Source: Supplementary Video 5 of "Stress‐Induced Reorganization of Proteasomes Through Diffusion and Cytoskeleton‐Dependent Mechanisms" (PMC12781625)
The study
The authors tag proteasome subunits at their genomic loci in human HEK293A cells and use several imaging methods to study where proteasomes are and how they move, at rest and under stress.

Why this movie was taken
It combines single-cell patch clamp with TIRF imaging, which mainly lights fluorophores close to the coverslip. The cells appear to be the PSMB2-eGFP line (core particle subunit); this is inferred from the three-cell layout, as the cited figure also shows a PSMD14-eGFP cell. In that layout only the left cell is patched; the other two are unpatched controls. Colour shows eGFP fluorescence intensity (dark/blue low, green to yellow/white high). The printed label gives the clamped potential, alternated between +100 mV and -100 mV, normally every 30 s. Camera frames were 60 ms, binned to 600 ms for analysis; the movie's own frame interval is not stated. The scale bar length is not given.

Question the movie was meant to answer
Does the proteasome signal near the coverslip change with the applied membrane potential, and how do patched and unpatched cells compare?

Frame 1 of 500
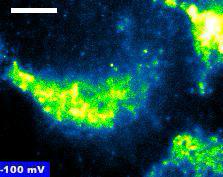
The proteasome is the cell's main protein-degrading machine: a barrel-shaped core particle, usually capped by regulatory particles that admit ubiquitin-tagged proteins. PSMB2 is a core β-subunit, so its eGFP tag reports cores, whether free or capped, and reports their abundance rather than their activity. TIRF excites roughly the lowest 100-200 nm of the cell, so the signal combines proteasomes at the basal membrane with those in the thin cytosol just above it.

The experiment asks whether membrane voltage changes that population. HEK cells typically rest at a few tens of millivolts negative, so -100 mV is hyperpolarized and +100 mV strongly depolarized. A response could mean proteasomes binding or leaving the membrane, but also the membrane itself moving relative to the glass. The two unpatched cells help reveal bleaching or focus drift.

The patched cell, presumably the elongated one lying apart from the two partly visible neighbours, is now held at -100 mV. Its proteasome signal is already strong but patchy, with dense clusters, small dim gaps and a faint margin; the gaps may be organelles excluding proteasomes or places where the membrane arches off the glass. One neighbour is much brighter, through closer contact or more proteasomes. This is the baseline; one frame cannot show voltage dependence.

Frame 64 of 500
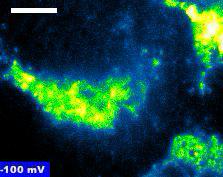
At a steady -100 mV, the patched cell keeps its basal proteasome population: its footprint holds and the dense regions stay as strong as at the start, rising by only about 1% overall. So hyperpolarization neither drives proteasomes off the basal membrane nor visibly recruits them, although a small gain could be masked by bleaching or by a slight brightening of the haze around the cells. The lower unpatched neighbour dims a little at first and then levels off, so the clamped cell is at least as stable as its control.

Within that stable total, the fine pattern keeps reshuffling. One isolated spot beyond the patched cell's dense region fades while another brightens, probably as proteasome-rich structures move in and out of the evanescent field. At the tapered tip, a faint thin process flickers into view around frames 40-60 and fades, probably a filopodium or membrane fringe touching the glass. In the lower neighbour, the small proteasome-poor gaps change shape but persist, which fits organelles displacing cytosol or local membrane lifting. This period sets the level, and above all the slope, that any response to +100 mV must be compared with.

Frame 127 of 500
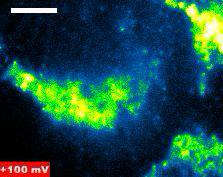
The patched cell is switched to +100 mV at frame 101, and its basal proteasome population stops rising and begins a slow decline. Up to the step its dense regions are still gaining slightly; by the end, 26 frames later, most of them are slightly dimmer, about 2-3% below the level at the step, with no abrupt jump and no change in footprint. Both unpatched neighbours brighten over the same stretch, so bleaching or focus drift shared by the field does not explain the turn. The loss is still small enough to be missed by eye.

A slow start tells us something about mechanism. Voltage reverses the field across the membrane almost at once, but ions screen it within about a nanometre of the cytosolic face, so a protein complex in the cytosol would hardly feel it. An indirect route is likelier, such as altered ion flux, lipid-linked attachment or movement of the membrane itself.

The faint signal beyond the tapered tip also fades soon after the step. An isolated spot near the far margin weakens too, though such spots came and go at -100 mV. The lower neighbour's gaps persist as its clusters rearrange.

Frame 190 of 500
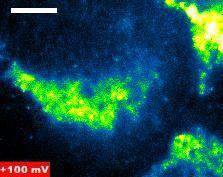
At sustained +100 mV the patched cell steadily loses basal proteasome signal, by about 7% across its dense regions during this interval. The decline is shared by the centre, both ends and the tapered tip's paired clusters, while the footprint barely changes, so proteasomes thin out within the contact area rather than being lost at a retracting edge. A loss this uniform fits a response to voltage, which acts on the whole membrane, better than local crowding by organelles.

The unpatched neighbours argue against bleaching or focus drift: the lower one ends only slightly below its starting level after redistributing its clusters, and the upper one does not dim. Dialysis into the pipette, if this is a whole-cell patch, remains possible because it too would affect only this cell; a halt or reversal at -100 mV would argue against it. The TIRF signal cannot say whether proteasomes leave the membrane or the membrane lifts slightly from the glass and takes them out of the evanescent field. Mammalian proteasomes can be held at the plasma membrane by the myristoylated regulatory subunit Rpt2 (PMC10686573), so release from an anchor is one candidate.

The tip's thin process stays absent, and the isolated spot near the far margin fades into the haze.

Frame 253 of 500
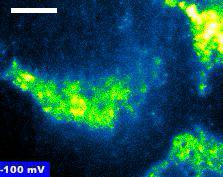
The patched cell returns to -100 mV at frame 201, and its basal proteasome loss stops. The dense regions drift down for another 10-20 frames, level off, then edge up by 2-3% by the end, without regaining what they lost at +100 mV. An arrest just after the switch argues against steady bleaching or washout as the cause of the earlier loss, and the lag again points to a slow intermediary. The upturn itself is less secure than the arrest, because the haze around the cells brightens by a similar amount. Proteasome signal also gathers into a compact central cluster in the second half, a local event that may reflect crowding or closer membrane contact.

The tapered tip responds sooner: within about 20 frames of the switch it extends a thin, beaded process, which shortens, reappears longer and is nearly gone by the end. It is probably a filopodium, retraction fibre or membrane fringe carrying small pockets of proteasome-containing cytosol. It was absent through most of the +100 mV period, so hyperpolarization seems to permit this activity, while its flicker at fixed voltage shows that something else sets its length.

The unclamped lower neighbour rearranges its clusters without following the step.

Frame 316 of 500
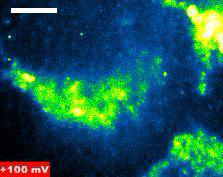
The patched cell regains basal proteasome signal through the rest of the -100 mV period, by about 4% across most of its dense regions, and the gain peaks just after the switch back to +100 mV at frame 301. By the last frames it has begun to fall. This matches the first step, where the change of direction also lagged the voltage, so the crispness of the dense regions soon after the switch is the tail of the recovery rather than recruitment by depolarization. Some of the recovery may be the brightening haze, but the turn downward is not. Within the total, the compact central cluster loosens and its densest part settles closer to the cell's outer margin.

Neither unpatched neighbour follows: both stay nearly level through the recovery and the step.

The tip's process re-extends strongly at -100 mV, then collapses within about 10 frames of the switch, faster than the proteasome signal turns. It had shortened once without a voltage change, but it has now disappeared after both steps to +100 mV, which points to a voltage-sensitive fringe, perhaps through membrane tension, ion entry or actin.

An isolated proteasome spot settles beside the faint margin during the late -100 mV period and then holds its position through the switch.

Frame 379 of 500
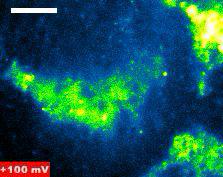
Held at +100 mV throughout, the patched cell again loses basal proteasome signal, by about 8% in its dense regions. As in the first +100 mV period, the decline is gradual and nearly uniform across the centre, both ends and the outer margin, while the footprint holds. Local clusters still break up and re-form on top of it, but they do not explain a loss shared by almost the whole contact area.

The unclamped lower neighbour turns its clusters over quickly yet ends slightly brighter, and the upper neighbour stays level. The same slow loss has now occurred in both +100 mV periods, only in the clamped cell, with a pause and partial regain between them. That makes depolarization the best explanation and leaves bleaching or pipette washout as weak ones. It still does not separate proteasomes leaving the membrane from the membrane lifting off the glass.

The tip's thin process stays withdrawn for the whole interval, as it did in the first +100 mV period. The isolated spot beside the faint margin stays put while others appear only briefly; it is probably tethered to membrane or glass.

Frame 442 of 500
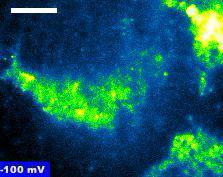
The patched cell returns to -100 mV at frame 401, and its second loss of basal proteasome signal stops. The dense regions reach their lowest level around the switch and then stay flat for the remaining 40 frames, with no whole-cell recovery yet. The arrest repeats what happened at the first return to -100 mV, where the halt also came well before any regain, so the population seems to respond to voltage over tens of frames rather than at once. Local contrast still comes and goes, including a brighter cluster near the outer margin, without changing the total.

The tip again reacts sooner. It puts out its thin process within about 10 frames of the switch, and the process then flickers in length. It has now reappeared after both returns to -100 mV and been absent through both sustained +100 mV exposures, so a link to voltage is likely in this cell; ion entry acting on actin, or a change in membrane tension, could provide it.

The unclamped lower neighbour reshapes its clusters at nearly constant total signal. The isolated spot beside the patched cell's faint margin persists through the step, supporting tethering.

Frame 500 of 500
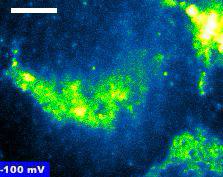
Still at -100 mV, the patched cell regains basal proteasome signal, by about 3% across most of its dense regions, while its footprint holds. Clusters brighten both near the outer margin and on the side facing the neighbours, so this is a broad gain on which local clustering is superimposed. The haze brightens less than this, and the unclamped lower neighbour dims towards the end, so a shared focus shift or rescaling does not account for it. The delay of roughly 40 frames after the switch resembles the lagged recovery in the previous -100 mV period.

The tip's process lengthens into a beaded strand, fades, then shows beads again. A fixed voltage therefore does not fix its length, but it stays active at -100 mV, whereas it was withdrawn at sustained +100 mV.

Across the movie, the patched cell's basal proteasome signal follows voltage slowly: it is lost at +100 mV, and at -100 mV it holds or partly returns, while neither neighbour shows this pattern. Whether the proteasomes themselves move, or the basal membrane changes its distance from the glass, needs a second membrane label in the same cell.

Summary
The proteasome's core particle degrades proteins once regulators admit them. Tagged PSMB2 reports where cores are near the basal membrane, not their activity or cap state. The patched cell passed through five periods of 100 frames each: -100 mV (1-100), +100 mV (101-200), -100 mV (201-300), +100 mV (301-400) and -100 mV (401-500). No clock is shown, so only frame numbers are given.

Its basal proteasome signal followed these periods slowly. Its dense regions held steady or rose slightly in the first period, fell about 8% in the first +100 mV period, stopped falling and partly recovered at -100 mV, fell about 8% again at +100 mV, then levelled off and regained some signal by 500. The losses were shared across almost the whole contact area, while its outline barely changed. Inner clusters and proteasome-poor gaps kept turning over at both voltages. A thin process at the tapered tip flickered at -100 mV and was withdrawn at sustained +100 mV. The neighbours reshuffled their clusters but did not follow the voltage.

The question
Yes, in this cell: the proteasome signal near the coverslip declines gradually at +100 mV, and that decline stops and partly reverses at -100 mV. The change is too slow and small to stand out between single frames, and it turns some 5-20 frames after a switch. The unpatched neighbours show no matching falls, which argues against bleaching, focus drift or display scaling as the cause. The loss at +100 mV is firmer than the regain at -100 mV, because haze around the cells brightens throughout and matches much of the regain in the third period; the last regain exceeds it. In the paper's Video 6, another cell stepped between the same potentials every 50 frames rises at -100 mV and falls at +100 mV in all five cycles. In Video 7, under the same steps, the signal shows little or no such swing; which label that cell carries was not established.

The movie does not show the mechanism. Proteasomes may leave the membrane or the cytosol beneath it, or the membrane may move relative to the glass. There is one patched cell here.

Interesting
1. The basal signal changes over tens of frames, although the voltage switches at once. Direct electrical pull on proteasomes is therefore unlikely; ion flux, loss of a membrane anchor such as myristoylated Rpt2 (PMC10686573), or membrane lifting are candidates. Confidence in the slow response is high, in any cause low. A second membrane label imaged in the same cell, and an Rpt2 mutant that cannot be myristoylated, would separate these.

2. The tip's thin process appears in all three -100 mV periods (faintly around 40-60, strongly from about 211-300 and 401-500), and disappears within about 10 frames of the step at 301. It may be a filopodium or membrane fringe whose contact with the glass depends on voltage. Confidence in the association is moderate, since it is one process in one cell and it also flickers at fixed voltage. A membrane dye and an actin marker under the same steps would test it.

3. One isolated proteasome spot settles beside the faint margin by about frame 300 and holds its position to 500, through the 401 switch, while others come and go. It may be tethered to membrane or be debris stuck to glass. Confidence in its immobility is high. A membrane dye, then washing or detaching the cell, would test its nature.

4. Dim signal around the cells rises steadily from 1 to 500 at both voltages, and also in Videos 6 and 7. Rescaling that compensates for bleaching is the likeliest cause, so slow trends in displayed brightness should be read with care. Raw intensities and a cell-free region would decide.

